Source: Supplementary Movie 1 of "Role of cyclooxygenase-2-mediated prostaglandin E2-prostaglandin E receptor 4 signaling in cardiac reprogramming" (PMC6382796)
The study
The authors try to turn mouse fibroblasts directly into cardiomyocyte-like cells with retroviruses carrying the cardiac transcription factors Gata4, Hand2, Mef2c and Tbx5 (GHMT), and test how small molecules, including the anti-inflammatory drug diclofenac, affect this conversion.

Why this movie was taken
It is part of the functional tests of the treated cells. Tail-tip fibroblasts from newborn mice were given GHMT plus diclofenac (10 µM in the methods) and cultured for 6 weeks. They were then loaded with Rhod-3, a calcium dye (red, brighter when intracellular calcium rises), and filmed live at 37 °C on a Keyence BZ-9000 fluorescence microscope. The methods say recordings were made within 30 min of changing to Tyrode's buffer, because background fluorescence from the medium rises. No stimulation is mentioned. Single panel, red channel only. The frame interval, total duration and scale are not stated, and no clock or scale bar is visible in the first and last frames.

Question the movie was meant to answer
Does intracellular calcium in these cells change over time without stimulation, and if so, where and with what pattern?

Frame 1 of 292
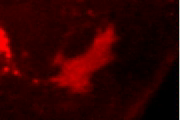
The cell at the centre is probably a tail-tip fibroblast partly converted to a cardiomyocyte-like cell after six weeks of GHMT and diclofenac, although nothing here marks its identity. GHMT aims to replace the fibroblast programme with genes for cardiac ion channels, calcium handling and sarcomeres, while diclofenac, a cyclooxygenase inhibitor, lowers prostaglandin E2 production and so its signalling.

In heart cells, depolarisation opens L-type calcium channels, the entering calcium triggers release through ryanodine receptors, and SERCA and the sodium-calcium exchanger then clear it. Immature cardiomyocytes can run this cycle without a stimulus, and in stem-cell-derived ones IP3 receptors contribute as well (PMC3069979). Cardiac fibroblasts have also been reported to oscillate (cited in PMC7646077), so neither spontaneous activity nor IP3-driven release would settle identity; the rhythm and spatial spread of any rise will matter.

The cell is elongated, with short processes at one end, and Rhod-3 fills its body fairly evenly, with no local hot spot or wave front. A neighbour beside it is brighter, small bright spots lie between them, possibly debris or dye trapped in organelles, and the surrounding layer is dim. Because Rhod-3 brightness also depends on dye loading and cell thickness, one frame cannot say whether this cell is at rest or mid-transient; only change over time can.

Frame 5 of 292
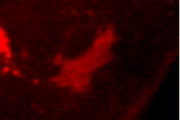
The central cell is probably clearing calcium from its cytosol, so the movie seems to have opened during the falling phase of a transient rather than at rest. Its Rhod-3 signal drops step by step over these frames along the whole cell body, lingering a little longer at the broad end, without a sharp dark front. That pattern suits removal throughout the cytosol: in cardiomyocytes SERCA pumps calcium back into the sarcoplasmic reticulum while the sodium-calcium exchanger expels the rest. Fibroblasts also have SERCA and plasma-membrane calcium pumps, so the decline alone does not show a cardiac identity.

Bleaching is a weaker explanation, because the bright spots beside the neighbour and the dim surrounding layer hold steady, though only a later recovery would exclude it. The neighbour does not take part: its core is saturated, but its unsaturated margin holds steady too. The central cell keeps its outline, with no clear shortening, so nothing here links the calcium change to contraction.

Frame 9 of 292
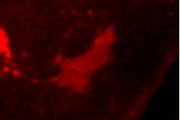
The central cell is still lowering its cytosolic calcium, but only slightly now, so it is probably near the end of the falling phase and approaching its diastolic (resting) level. Its Rhod-3 signal slips a little further along the whole body, by steps barely larger than the flicker between neighbouring frames. Slowing would be expected if pumps and exchangers are doing the clearing: as free calcium falls, SERCA and the sodium-calcium exchanger have less to carry, until removal balances leak from the stores and across the membrane.

The narrow end stays slightly brighter than the middle, more likely because of cell thickness or dye distribution than a local release site, since no rise spreads from it. One small spot beside the processes dims as well, but it lies in line with one of them and is probably part of the cell's own thin extension, so its fall does not count as bleaching; the spots farther away do not fall. The cell has not started a new transient and shows no clear shortening.

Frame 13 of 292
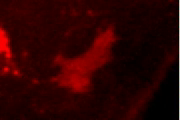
The central cell has probably begun a new calcium rise, and it starts locally, at its broad end. Its cytosolic calcium stayed near the resting level for several frames, then Rhod-3 brightened within a single frame at that end, well beyond the earlier flicker. The middle and narrow end have barely changed. The neighbour and the small bright spots do not brighten with it, so a lamp or focus change is unlikely, and a rise without stimulation makes bleaching a poor account of the earlier decline.

A membrane depolarisation would usually open calcium channels across the whole cell almost together, so a one-sided start fits better with stores releasing calcium at one site. Ryanodine receptors could do this in a cardiomyocyte-like cell, and IP3 receptors in a fibroblast. Calcium-induced release could then carry the rise along the cell as a wave, but no spread is visible yet.

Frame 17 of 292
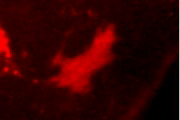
The central cell has now raised calcium throughout its cytosol, and the rise spread from part of the cell rather than switching on everywhere at once. The first release stayed confined to the broad end for two frames and even faded slightly. Rhod-3 then lit a small spot on the edge of the middle body and, a frame later, most of that middle; from there the rise ran both ways, toward the narrow end and back through the processes and broad end, reaching the far tip last. The broad-end release was therefore either a separate event or a trigger that acted at a second site; calcium between the two was not seen to rise.

This order suits calcium-induced release, in which calcium from one group of store channels opens the next. Ryanodine receptors could carry it in a cardiomyocyte-like cell, but IP3 receptors can too. Most of the rise takes about three frames, faster than the earlier decline, as expected when open release channels briefly outpace the pumps. The neighbour's signal stays steady, and the cell shows no clear shortening.

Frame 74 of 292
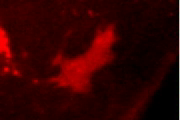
The central cell is running a repeating calcium cycle, but it does not always start it in the same place. Of the three transients in this stretch, the first starts beside the processes, the second at two spots, one beside the processes and one in the mid-shaft, and the third at the edge of the broad end. Each then fills the cell, and Rhod-3 peaks last at the narrow tip, about three frames after the start. Successive starts are 17 to 19 frames apart.

Between transients, two releases stay local. One flashes at the broad end and dies, and one beside the processes creeps a short way toward the shaft and fades. Each comes three to six frames before the next full rise, so excitability is probably recovering by then: stores may be partly refilled but not yet able to sustain a wave everywhere. A voltage change would be expected to reach the whole membrane almost together, so these local failures favour store release, though IP3 and ryanodine receptors both remain possible.

Peak and resting levels stay similar, so the cell is neither running down nor overloading. The neighbour does not join in, and no shortening is clear.

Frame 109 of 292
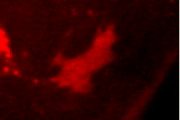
The central cell is still cycling calcium without any stimulus, and its stores evidently refill well enough to support two more full releases. The first rise starts beside the processes, after a faint flicker at the broad end, and takes about four frames to reach the narrow tip. Later a weak release appears in the mid-shaft, drifts a little toward the narrow end and dies. Three to four frames after it, the second rise begins at two separate places in the same frame, the middle body and the broad end, and fills nearly the whole cell one frame later. Calcium then falls more slowly as pumps and exchangers remove it.

Two starting points explain why this rise is the most abrupt so far: two fronts have less distance to cover. A depolarisation opening surface channels remains possible, and blocking L-type channels slows calcium transients in reprogrammed cells elsewhere (PMC4579788). However, the quiet gap between the two spots fits separate store-release sites better. The far tip still brightens last. The neighbour stays steady, which argues against a lamp change, and the cell shows no clear shortening.

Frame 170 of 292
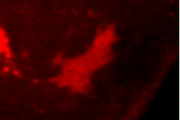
The central cell keeps cycling, but one release in this stretch is premature and incomplete. It starts beside the processes only nine frames after the previous start, creeps through the body over about five frames instead of two to three, and rises only about half as far as usual at the far tip and around the lower processes. Stores or release channels had probably not fully recovered; in heart cells, release strength after an earlier event recovers over a time matching store refilling (PMC5796647).

The next transient comes after 16 frames, starts at the broad end and fills the cell completely. A later release beside the processes spreads through part of the broad half and fails, and about six frames afterwards a full rise begins chiefly in the mid-shaft. The last rise starts beside the processes, with the lower broad end and narrow tip lagging, so the body is dimming by the time the narrow end peaks.

The trigger zone thus moves between several sites, and release spreads from whichever leads. The full rises match earlier peaks and troughs, so the cell shows no exhaustion or overload. Ryanodine and IP3 receptors remain indistinguishable, the neighbour stays steady, and no shortening is clear.

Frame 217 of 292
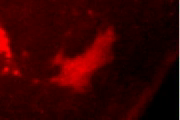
The central cell now settles on one trigger zone: all three transients in this stretch begin beside the processes, as the previous one did. From there Rhod-3 brightens through the body within about a frame, reaches the broad end and narrow end one to two frames later, and peaks last at the far tip, about three frames after the start. The narrow end stays brightest as the body fades. The cell is now early in the third rise. Store channels beside the processes are probably denser or more sensitive, or simply recover first; neither the channel type nor cardiac identity is settled.

No local failures interrupt this run, and starts are 16 to 18 frames apart, within the range already seen, so the cell is not clearly slowing. Clearance to the trough still takes longer than the rise, and the cell returns to a similar low level, so removal balances release. The neighbour stays steady. The edge near the processes looks slightly different during the rise, but brightening alone can shift an apparent edge, so contraction remains unproven.

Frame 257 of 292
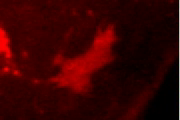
The central cell first fails to carry a release into its narrow tip, then fires that tip on its own. A full-strength rise starts in the mid-shaft and fills the body and broad end, but weakens in the narrow end and leaves the far tip at rest. About eight frames after that peak, Rhod-3 brightens sharply at the tip, spreads down the narrow end toward the shaft over three frames and dies, while only a faint, separate release appears beside the processes.

The two failures fit together. The tip had not released for over 20 frames, so its stores were probably full, whereas the shaft had released only about ten frames before and was probably still refractory. The tip can therefore start a release, and is not only the last place a wave reaches. Such confined events favour store release over a whole-cell depolarisation. Why the first wave stopped is less clear, because other waves after equal intervals reached the tip.

A few frames later a full transient starts beside the lower processes, fills the cell and reaches the tip last, so recovery there is quick. The neighbour stays steady. Ryanodine and IP3 receptors both remain possible, and no shortening is clear.

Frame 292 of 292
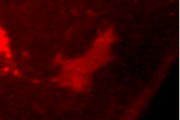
The central cell completes one more full cycle, rests for longer than before, and in the last frame begins another release at its broad end. A release beside the processes first flashes for two frames and dies. Three frames after it began, a full rise starts elsewhere, in the mid-shaft, fills the cell and reaches the tip last. Rhod-3 then sinks along the whole body and stays low until the broad end brightens alone, 25 frames after that rise started; earlier starts were 9 to 21 frames apart.

This broad-end spot matches the one that lit early in the movie, so the cell probably has a few fixed release sites, beside the processes, in the mid-shaft, at the broad end and at the tip, and whichever recovers first may lead. The movie ends before showing whether this release spreads or dies out.

Overall, this cell cycles calcium spontaneously, with a loose rhythm, variable start sites and no lasting rundown, while its neighbour shows no detectable cycling. Spreading store release fits best, but without a timescale, channel blockers or measurable shortening, a cardiac mechanism remains possible rather than shown.

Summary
One cell, unstimulated, repeatedly raises and clears cytosolic calcium. After the fall that opens the movie, it makes 16 spreading rises, with whole-cell peaks near frames 17, 35, 52, 72, 87, 106, 118, 132, 153, 168, 185, 203, 219, 234, 254 and 270. Starts are about 17 frames apart on average (range 9–21). No further whole-cell rise follows in the last 22 frames.

Every spreading rise is first seen in only part of the cell. Three start zones recur: beside the processes, mid-shaft and broad end. Fourteen rises fill the cell at full strength, reaching the narrow tip last, about two to four frames after the start; 118 is weak and patchy, and 234 never reaches the tip. Other releases stay local: broad end at 29, beside the processes at 43, 143 and 264, mid-shaft at 100, narrow end at 242–246. At 292 the broad end brightens alone. Store channels probably open at one site and recruit others by calcium-induced release; pumps and exchangers then clear calcium more slowly. Amplitudes hold to the end, so neither rundown nor strong bleaching is apparent. Averaged outlines at rest and at peak show no shortening as large as 3%.

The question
Clearly for calcium, only partly for what it means. Rhod-3 rises and falls throughout the central cell without any stated stimulus: compare 12 with 17, or 215 with 219. The pattern is recurrent but irregular, usually a whole-cell wave, with local failures. The neighbour shows no cycling, even in its unsaturated margin, but it is cut off by the edge of the field. The authors call these spontaneous oscillations in induced cardiomyocyte-like cells. One cell, no control, no timescale and no identity marker mean the movie cannot show that the mechanism is cardiac or that diclofenac caused it. IP3 receptors also contribute in stem-cell-derived cardiomyocytes (PMC3069979), so even the channel type would not decide.

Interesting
1. Recovery may be local. The rise starting at 113, only nine frames after the last, is weak. The tip, skipped at 234, fires alone at 242 but cannot spread into the shaft that had just released. Moderate confidence: few events, and 234 itself follows an ordinary interval. Test: store-calcium imaging and partial SERCA inhibition.

2. Failed local releases fall three to eight frames before the next full rise, often at another site. They may mark returning excitability, or a small calcium rise may prime the next wave. Low to moderate confidence: six events. Test: faster imaging and local calcium uncaging.

3. The most abrupt rise, at 104–106, begins at two separated spots at once, which may be chance, recovery in step, or a depolarisation reaching the most excitable sites first. Low confidence, because coarse sampling could hide a link. Test: simultaneous voltage and calcium imaging, with L-type, ryanodine-receptor and IP3-receptor block.

